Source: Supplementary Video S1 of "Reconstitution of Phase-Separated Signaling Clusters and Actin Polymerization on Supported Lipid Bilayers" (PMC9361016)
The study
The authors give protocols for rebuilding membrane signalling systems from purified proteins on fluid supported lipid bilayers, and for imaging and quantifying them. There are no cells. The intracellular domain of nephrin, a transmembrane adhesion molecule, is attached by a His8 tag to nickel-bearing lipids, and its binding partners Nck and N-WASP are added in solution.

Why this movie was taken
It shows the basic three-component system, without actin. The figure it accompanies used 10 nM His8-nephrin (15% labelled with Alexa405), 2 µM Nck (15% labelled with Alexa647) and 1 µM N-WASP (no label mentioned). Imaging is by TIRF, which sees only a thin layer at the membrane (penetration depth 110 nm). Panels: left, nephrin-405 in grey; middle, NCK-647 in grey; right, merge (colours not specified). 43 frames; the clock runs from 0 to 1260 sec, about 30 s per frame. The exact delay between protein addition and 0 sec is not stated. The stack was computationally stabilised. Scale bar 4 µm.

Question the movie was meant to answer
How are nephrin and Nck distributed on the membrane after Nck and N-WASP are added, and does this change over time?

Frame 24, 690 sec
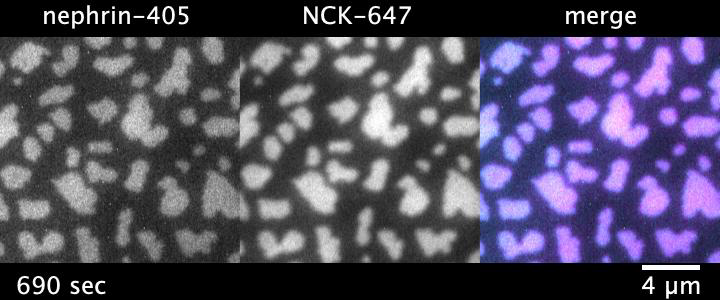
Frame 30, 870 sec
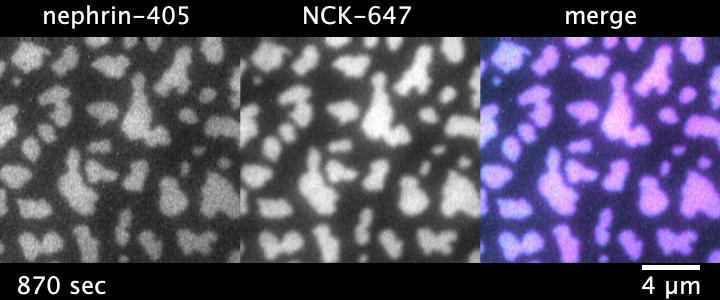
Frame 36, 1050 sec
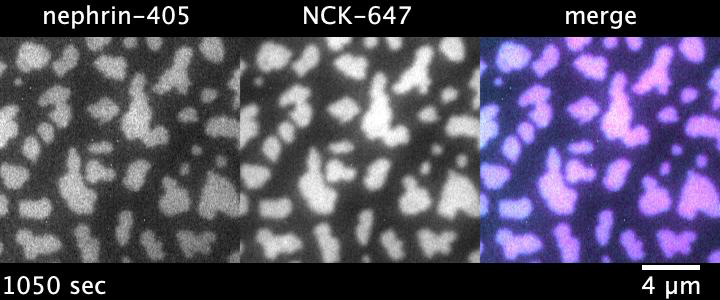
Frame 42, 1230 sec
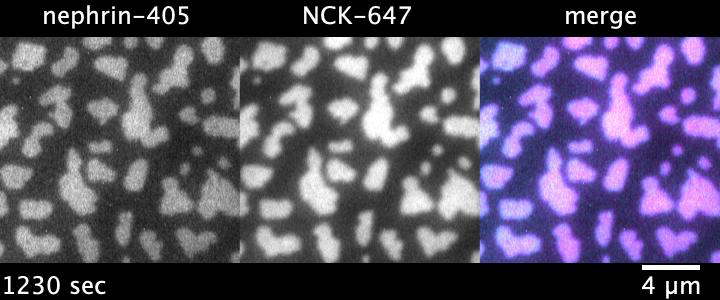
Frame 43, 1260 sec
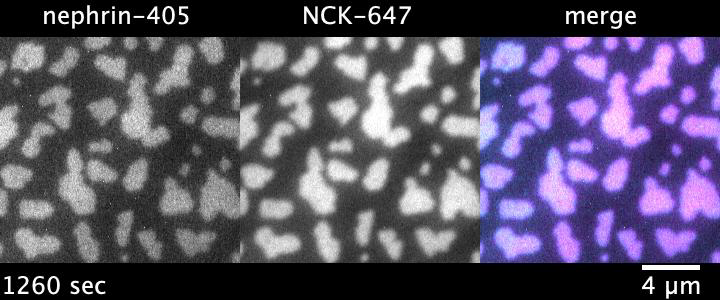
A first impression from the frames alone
Two domains lie side by side across a narrow gap that follows both outlines for about 8 minutes without fusing. After the small domain docks at 780 s, its neck and the hooked domain's left edge run nearly parallel across a sub-micrometre gap, still open at 1260 s. The paired strips at upper right also kept a conformal gap from 60 to 150 s before joining. Elsewhere small neighbours cross gaps and fuse within one or two frames. If edges fluctuate freely and fuse on first touch, a long facing border should have many chances. A barrier to close approach is possible: slow drainage of crowded dilute nephrin or lipid, steric or electrostatic repulsion between edges, or a bilayer defect. Earlier notes put slow growth down to rare encounters; this hints that some encounters fail.

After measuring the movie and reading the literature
Close protein domains fuse late; no lasting barrier
One pair of protein-rich patches on an artificial membrane stayed about 0.3 micrometres apart for over sixteen minutes, yet another image of the same field in the paper shows that pair fused, so nothing kept them apart for good.

Nephrin, Nck and N-WASP condense into flat, irregular domains on a fluid bilayer, and these enlarge partly by fusing. The first reader noticed one large domain and a hooked neighbour lying edge to edge without fusing, and suggested a barrier.

The test this needs cannot be settled here. Whether a gap lasts longer than independently moving edges allow depends on how close edges must come to fuse, and frames 30 s apart miss faster motion.

The gap itself is real. A valley separates this pair in 17 of 17 frames from 780 to 1260 s, in both channels. Fits give about 0.3 µm, below the apparent resolution. The pair had been within about 0.5 µm since 270 s, so the encounter lasted over 16 minutes. The strips at upper right stayed apart for about four frames, then joined.

A lasting barrier is not supported. The strongest evidence is the paper's own Figure 3B: its TIRF panel shows the two domains apart, but the epifluorescence panel of the same field shows them as one body in both channels. Other neighbours have merged too, so that image is probably later, although both are labelled 20 min. Blurring the last movie frame does not remove the gap. One of eight positions along the gap clearly lay under a domain at 60-90 s, which argues against a defect there.

The long wait has an ordinary candidate cause. Edge steps per 30 s fall from 0.075 to 0.047 µm, while fusion of narrow gaps falls from 10 of 39 pair-frames to 4 of 70. Among late pairs other than this one, 4 of 50 pair-frames ended in fusion, against 0.8 expected if edges must meet and 2.3 if they fuse at 0.1 µm.

Some measurements go the other way. For this pair alone, no fusion in 20 pair-frames has probability 0.72 if edges must meet, but about 0.04 if they fuse at 0.1 µm. It was picked for its long survival among 62 close-pair tracks, which weakens that figure. The same null also predicts too few early fusions, 0.8 to 6.5 against 10, so it misses something about how domains join. A temporary slowing therefore stays possible. An apparent joint motion of the facing edges was discarded, because independent synthetic edges gave the same false correlation.

Coalescence through edge fluctuation over minutes was described for these proteins in 2014 (PMC4238058), and the source paper reports fusion over 20 minutes. Interest is low.

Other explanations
1. Temporary slowing of the last approach (drainage of the dilute phase, slow bond exchange): about 16%. For: apparent narrowings without fusion; A-B survival is unlikely (0.03-0.04) if edges fuse at 0.1 µm. Against: likely (0.72) if full closure is needed; other late pairs fuse at or near the null (4 of 50); A-B was selected. My edge-correlation test cannot decide.
2. Lasting steric or electrostatic repulsion: about 4%. For: 0 of 17 for A-B with a border of at least 1 µm. Against: 1 of 6 other such pair-frames fused, equal gaps fuse elsewhere, and A-B appears fused in Fig. 3B. A range of 0.3 µm far exceeds molecular size (inference).
3. Bilayer defect along the gap: about 1%. Against: 1 of 8 stations clearly lay under a domain in frames 3-4 (0.74, 0.67) and the gap fills in Fig. 3B. No lipid image.
4. Already joined, the gap being an optical seam: about 1%. Against: the fitted gap is near 0.3 µm and the valley stays well below 1 in 17 of 17 frames.

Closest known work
PMC4238058 (opened; Banjade and Rosen 2014) is nearest: same three proteins on bilayers; irregular clusters with low line tension; edges fluctuate over seconds and over minutes this leads to coalescence; rare fission. Same: fusion through edge fluctuation over minutes. Differs: the passages read give no survival of individual gaps. What is left as new is only that count for one movie, with no established mechanism.
PMC11788481 (opened): simulated sticker-spacer condensates whose merger is arrested by long-lived bonds; 3D, droplets in contact.
PMC10608175 (opened): elastic barrier to fusion of lipid domains, at nanometre range.
PMC8613291 (not opened, abstract only): chromatin network slows nucleolar coalescence.

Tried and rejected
Cross-gap edge correlation first looked strong (r about 0.74), as if the edges moved together. A synthetic control with independent edges gave a false r of 0.9 at 0.28 µm and 0.79 at 0.4 µm, so it was dropped, along with the small apparent spread of gap width. A first two-edge fit failed through a coding error and was redone. Blur as the cause of the fused look in Fig. 3B is unlikely. The independent-edge null is kept only as a rough guide, because it fails to reproduce early fusion.

